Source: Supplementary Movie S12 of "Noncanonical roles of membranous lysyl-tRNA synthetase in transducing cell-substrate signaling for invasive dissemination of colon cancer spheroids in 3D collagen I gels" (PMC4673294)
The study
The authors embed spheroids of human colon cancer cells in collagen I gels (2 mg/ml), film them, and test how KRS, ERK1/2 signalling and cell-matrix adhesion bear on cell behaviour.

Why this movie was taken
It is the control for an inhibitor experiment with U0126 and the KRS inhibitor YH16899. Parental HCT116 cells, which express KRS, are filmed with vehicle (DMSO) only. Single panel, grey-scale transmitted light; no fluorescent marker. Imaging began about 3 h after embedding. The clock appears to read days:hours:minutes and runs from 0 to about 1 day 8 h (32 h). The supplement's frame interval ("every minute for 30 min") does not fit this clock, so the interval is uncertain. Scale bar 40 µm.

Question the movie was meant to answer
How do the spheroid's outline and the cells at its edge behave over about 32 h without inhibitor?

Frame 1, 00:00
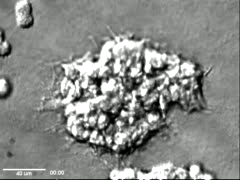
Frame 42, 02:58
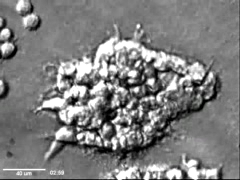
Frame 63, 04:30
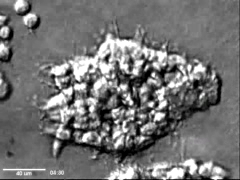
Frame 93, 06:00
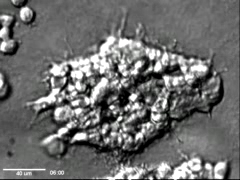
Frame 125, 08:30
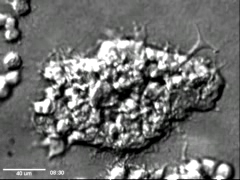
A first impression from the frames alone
Cell escape and margin advance occur on different sides. All three invading groups come off the upper side. Yet the crest of that margin is at about the same place at 32 h as at 00:00, within roughly 5 µm by eye. The flank facing the lone cells moves tens of µm and no invading group clearly comes off it before it leaves view. Escape is therefore not a stronger form of collective advance here: a side seems to do one or the other. Possible inferred causes are that losing leader cells removes the pull on the margin, that the gel differs between sides, or that loose and firm junctions are sorted around the edge.

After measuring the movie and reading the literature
Tumour-ball edge stays put where cells leave
In one clump of colon cancer cells in collagen, all three groups leaving the top crossed an edge that hardly moved before they left, while the left side spread about 35 µm; but an outgrowth also came from the advancing lower-left corner, the bottom edge did neither, and in one of three comparison movies cells left from the same sides that advanced, so escape and advance are not exclusive.

This is the vehicle control of Figure 4A: the same spheroid appears in that row. The film holds 65 distinct images about half an hour apart.

What is seen: the crest of the upper margin stays within about 2 µm of its starting place for 32 h, and all three clearly detached groups leave the upper side, from about 8, 13 and 16-22 h. The left flank moves about 35 µm in 20 h, then merges with lone cells. Gel texture shows no drift that could explain this through about 24 h; after that it cannot be matched.

What speaks against the either-or reading: from 3 h an outgrowth, later of several cells, comes from the advancing lower-left corner, so one of four outgrowths is on the advancing side. It stays attached and partly out of focus. The bottom edge neither advances nor releases cells, and the right tip moves mostly in the first hour. In KRS-overexpressing S6, eight of nine escape sectors also advanced; over four movies 14 of 24 did. An automated outline of this spheroid shows less movement at the three upper exit sectors by 8 h, but the difference vanishes once the lower-left outgrowth is counted. Late in the film a dim fringe grows above the crest, so the top may advance in another plane.

What speaks for a weak trade-off: parental S1 and control-virus S17 lean the same way, and their edges fall back a little where cells left. No movie is significant alone in a circular-shift test, and pooling all three comparison movies gives p 0.20. The sectors were read by eye and unblinded. S13 with U0126 shows almost no escape or spread and cannot help.

On cause, one step can be taken. The crest was still for hours before any upper group left, so losing leaders did not first hold it back. Everything else is untested: fibres, junctions, tension and depth were not imaged.

The simplest account is uneven behaviour around an irregular aggregate plus depletion, since cells that leave no longer count as margin. PMC11665421 invokes that counting effect for a plateau in spheroid radius and reports mixed modes in one spheroid. PMC8887745 shows that imposed fibre direction biases sides.

The source paper scores whole spheroids (21 of 24 here) and, in the passages and figures read, does not compare sides. What survives, for this one spheroid: groups can leave a margin that is not advancing.

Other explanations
Tests needed for any cause (collagen imaging, junction or traction markers, z-stacks) cannot be run on this grey-scale single-plane movie.

1. Loss of leader cells removes pull (about 5% as main cause). For: S1 and S17 edges fall back where cells left. Against: here the crest is flat for 8-13 h before any upper group leaves, so loss cannot be what first held it back.

2. Gel differences between sides, or fibres bridging to neighbours (about 15%). For: the left flank advances to lone cells and merges; S1 sends chains to its upper neighbour; tangential versus radial fibres bias invasion (PMC8887745). Against: the neighbour at the bottom draws no bottom advance; fibres not seen.

3. Loose and firm junctions sorted around the edge (about 5%). For: nothing measured. Against, weakly: in Figure 1E the parental spheroid and its small outgoing group are both E-cadherin-positive. P-cadherin or sorting by side not shown.

4. Single-plane imaging hides upper advance or left escape (about 15% as substantial contributor; overlaps others). For: late fringe above the crest, blurred lower-left lobe. Against: the crest edge stays put.

5. Stage drift (under 3%). Against: gel shift 2 px or less where it can be matched, to about 24 h.

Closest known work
Nearest: PMC11665421 (opened). A549 and MV3 spheroids in collagen: MV3 spheroids sometimes show strand-like and dissociated-cell states together, and a plateau in spheroid radius is put down to cells that dissociate and are not counted. Same: the counting effect and mixed modes. Differs: whole-spheroid radius, other cells. What is left as new: only the side-by-side description in one HCT116 spheroid.

PMC8887745 (opened): invasion is stronger along radial than tangential fibres around a spheroid; detached single cells appear later. Same: sides differ. Differs: alignment is imposed; no opposition of escape and advance in the passages read.

PMC11078555 (opened): spheroids on collagen; spreading as a collective front or single-cell escape, related to traction and surface tension. Differs: compares cell lines, not sides.

PMC10760762 (abstract only): leader cells protrude along aligned fibres and elongate the whole cluster.

PMC7281339 (abstract only): collective and individual modes in pancreatic spheroids.

PMC4673294 (source, opened).

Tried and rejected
Local-contrast outline: usable to about 14 h, then it fuses the body with escaped cells and neighbours. A second threshold with opening could not separate attached cells in S1 and S6 and failed on late main frames. Phase correlation failed on a library argument, replaced by shift search with a positive control. Gel matching fails after about 24 h. Camera specks rejected as drift marks. Right-edge tracker mis-locks. The p 0.04 for the main movie at 8 h rejected because it depends on leaving out the lower-left outgrowth. The S1+S17 pooled p 0.028 rejected because S6 was dropped after the fact.

